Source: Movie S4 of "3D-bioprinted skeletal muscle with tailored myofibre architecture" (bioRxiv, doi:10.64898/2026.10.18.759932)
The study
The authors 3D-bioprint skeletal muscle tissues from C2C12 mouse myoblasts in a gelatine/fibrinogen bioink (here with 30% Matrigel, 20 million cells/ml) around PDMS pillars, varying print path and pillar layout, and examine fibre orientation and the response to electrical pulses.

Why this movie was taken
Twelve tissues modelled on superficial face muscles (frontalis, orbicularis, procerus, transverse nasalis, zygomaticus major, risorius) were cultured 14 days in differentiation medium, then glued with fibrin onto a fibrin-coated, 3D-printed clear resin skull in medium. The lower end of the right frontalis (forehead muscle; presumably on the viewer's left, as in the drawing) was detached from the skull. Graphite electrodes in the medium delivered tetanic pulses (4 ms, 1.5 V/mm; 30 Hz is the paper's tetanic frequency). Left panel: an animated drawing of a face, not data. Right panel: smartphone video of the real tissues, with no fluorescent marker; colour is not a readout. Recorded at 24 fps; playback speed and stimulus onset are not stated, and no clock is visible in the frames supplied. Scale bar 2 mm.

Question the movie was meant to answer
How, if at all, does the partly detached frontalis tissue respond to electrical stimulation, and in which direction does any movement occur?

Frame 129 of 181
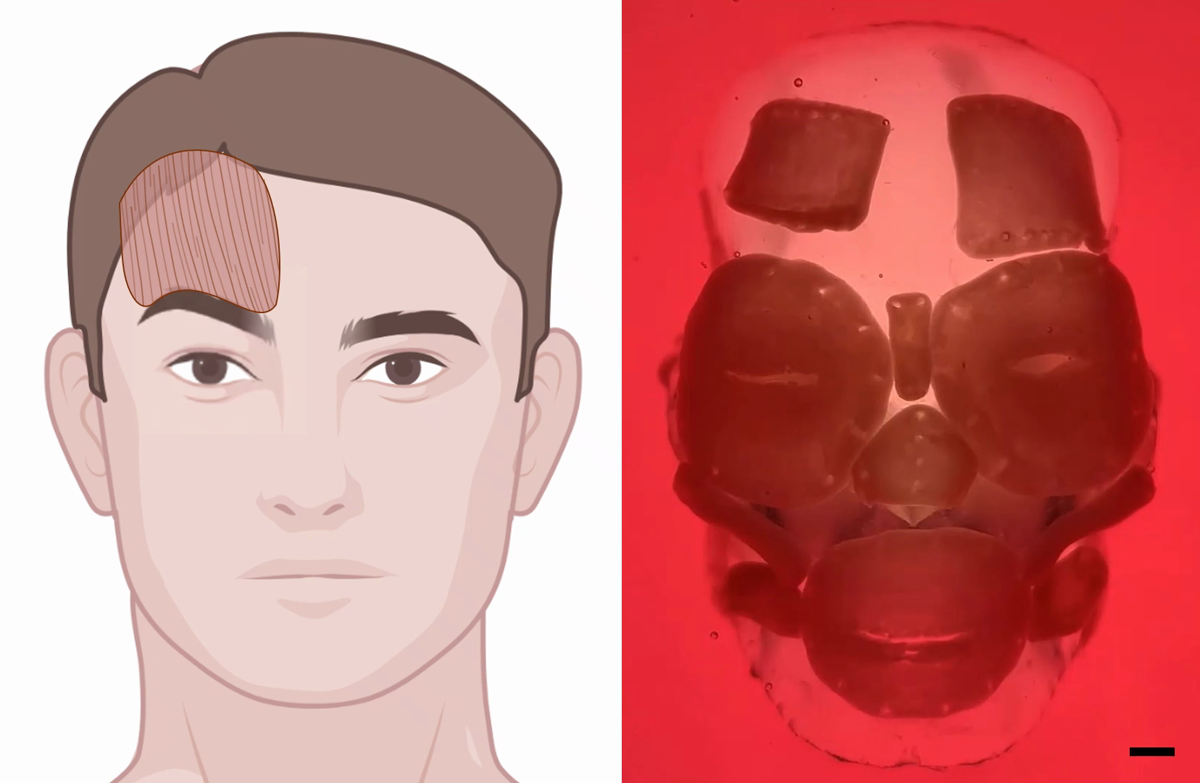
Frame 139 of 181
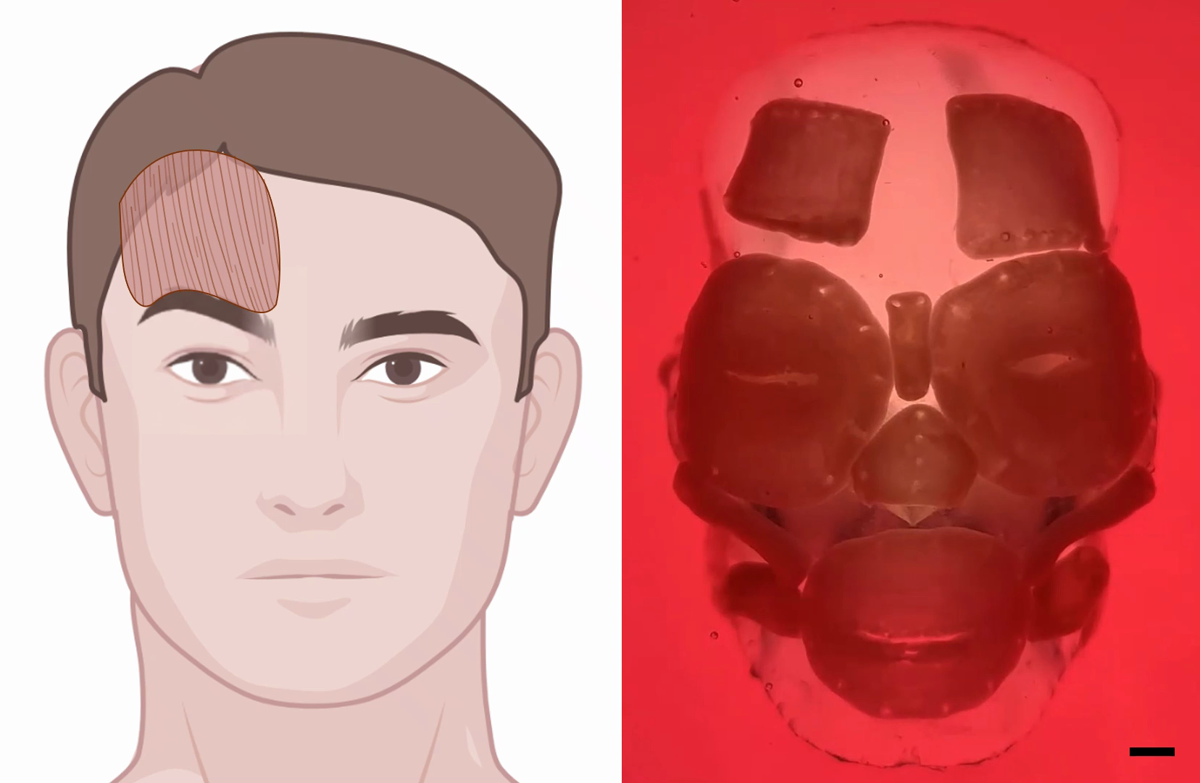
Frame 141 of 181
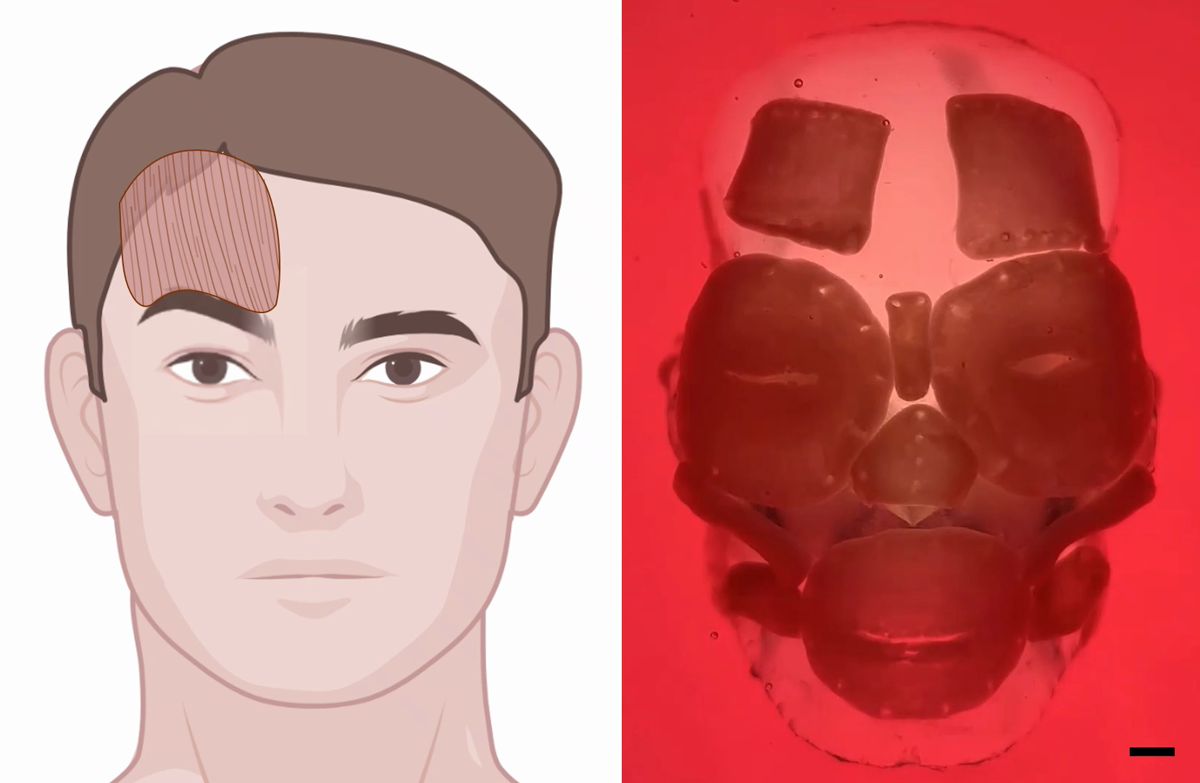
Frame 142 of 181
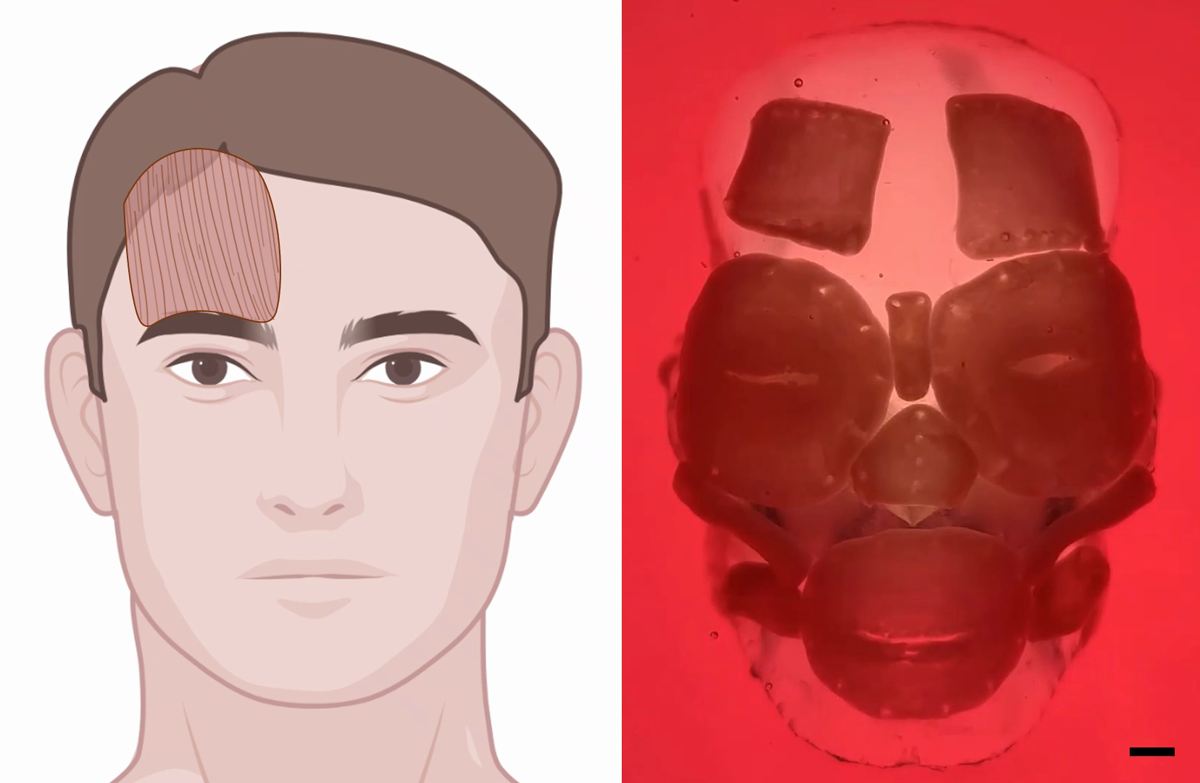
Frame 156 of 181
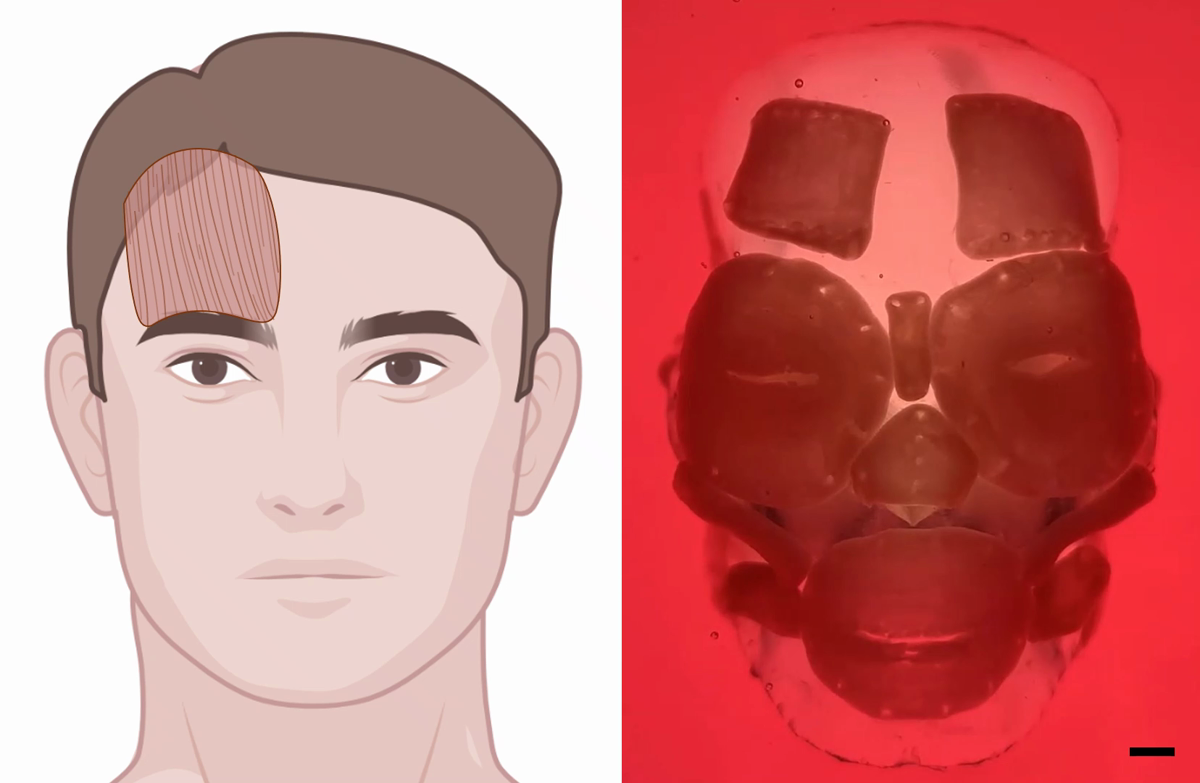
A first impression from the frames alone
The sheet does not return to its starting length: about a quarter of peak shortening remains when the live video ends. Frames: the inner corner rose about 2 mm. It fell quickly from 137, crept through about 156, and was still about 0.45 mm short near 162-163, with the edge darker than in frame 72. From about 164 the image is held, so permanence is unknown. Established knowledge: relaxing muscle needs external load or passive recoil to re-lengthen, and this sheet has no antagonist or lower anchor. Inference: the rest could be unfinished viscoelastic recovery, slow loss of myosin tension, friction, residual curl, or a new slack length set by the first pull. If each pull ratchets the tissue shorter, an unanchored printed muscle would be a poor repeat actuator.

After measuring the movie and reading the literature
Printed muscle not fully re-lengthened when footage ends
After one electrically driven pull, the half-freed printed forehead muscle had regained about three quarters of its lost length when the live footage stopped, probably about one second after release began, and whether it later recovers fully was not filmed.

A printed C2C12 forehead-muscle sheet, glued at its top and free at its bottom, was driven into one tetanic contraction. Did it regain its starting length?

First the limit: this is one contraction of one tissue, and the test that would decide, longer live footage, is missing. What is seen is that recovery was incomplete when live footage ended. The area shrank by 21% and the inner corner rose 1.9 mm; at frame 163, 24-27% of the shortening remained by area, mean edge or corner, about 0.45 mm. Fixed structures moved far less. Five of five pillar-hole features inside the free border were displaced by 0.30-0.42 mm, so this is not only a curled rim.

Time matters. Stills bracket a short live section, and every fifth live frame is a duplicate, as expected for 24 fps footage in a 30 fps file. S1's 1 Hz twitches recur every 30 frames. On that inference, filming stops about 0.9 s after release begins. The hole row was still descending, 0.6-0.8 px over the last seven frames, though slowing. Against this, the corner showed no resolved movement after frame 160, and a curve with a permanent offset fits about as well as one with full recovery. I favour unfinished recovery at about 70%.

Other tetanised tissues give partial support (fractions calculated). In S2, three of three structures with usable landmark pairs kept 31%, 73% and 34% of peak shortening at the last live frame; its frontalis sheets could not be measured. S3 is mixed: one zygomaticus tip kept about 31%, the other about 8%, and the glued left frontalis about 10%. Both movies then cut in one frame to their opening image, so their closing frames do not show recovery. In S1, rest length drifts down by about 0.5-1% over eight or nine twitches by one measure, but hole spacing partly rebounds, so ratcheting is only hinted at.

The mechanism is untested. Slow recoil of an unloaded viscoelastic tissue is the simplest account. Related actuators return with the help of scaffold elasticity, and antagonistic pairs are said to prevent shrinkage. The paper's text and Figs 4 and 5 report direction and amplitude, not recovery. The first reader's observation stands; a new slack length or ratchet does not follow from it. Filming for a minute after one train, over repeated trains, and with a light return spring would settle it.

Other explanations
1. New, shorter slack length set by the pull, or a ratchet: about 15%. For: the constant-offset fit above; in S1, second-moment length falls over about nine twitches in the parallel (268.8 to 266.3 px, 0.9%) and fusiform (296.4 to 293.4 px, 1.0%) tissues and circular area falls 0.5%. Against: the S4 hole row is still moving; S1 pillar-hole spacing falls only 0.5% in the parallel tissue (203.9 to 202.9) and rebounds to 203.7 at the last reading, and the fusiform spacing also turns back up (244.3 to 245.0). S1 has no long unstimulated baseline and may include tilt or incomplete recovery between beats. S4 has one pull, so ratcheting is untestable there.
2. Residual curl or fold of the free rim as the only cause: about 5%. For: thick dark rim at peak and darker edge at 163. Against: 5 of 5 hole-row features inside the rim are displaced. It may contribute.
3. Friction or fibrin stickiness on the skull as sole cause: about 5%. For: the edge rests on a fibrin coat. Against: free tissues in S2 also end short, though they too lie on a surface and touch or are glued to neighbours.
4. Persistent active tension alone: about 5%; cannot be separated from passive creep without force data or blebbistatin.
5. Drift, focus or threshold artefact: excluded at this size.

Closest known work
Nearest opened: PMC13658790 (passages). Muscle-on-hydrogel actuators return to the passive state through muscle relaxation plus elastic energy in the scaffold. Same: return depends on relaxation and a spring. Differs: a spring is present and return is described. Left as new: only a measured shortfall, in one sheet without such a spring, at about one second.
PMC7127912 (passages): spontaneous shrinkage lowers a muscle robot's contractility; antagonistic pairs are said to prevent it. Same: unopposed muscle ends shorter. Differs: slow shrinkage, not the second after a tetanus.
PMC9421439 (passages): C2C12 myooids, twitch and tetanic force; no unloaded re-lengthening in the passages seen.
PMC8625600 (passages): anchors counter shrinkage in culture; not relaxation.
PMC11832124 (abstract only): lizard jaw muscle whose force does not return to baseline between contractions; native muscle, force not length.

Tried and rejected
Camera drift and threshold dependence rejected as causes. S2 segmentation merged touching tissues, so landmarks were tracked. Not used for low correlation or ambiguous jumps: orisTop, orisBot, risR_out, fR_br in S2 and the eyelid tracks in S3; without fR_br the S2 right frontalis has no length measure. Risorius tips had no independent second landmark. S3 landmarks are small movements (mostly <4 px), some still drifting, and were given little weight. Cumulative optical flow in S4 disagreed with direct registration and hole tracking (-15.9 vs -11 px at the lowest row) and was dropped. S1 fusiform peak spacing by hole tracking was unreliable. Exponential fits did not decide between full recovery and permanent offset; the first single-exponential area fit diverged and was redone.

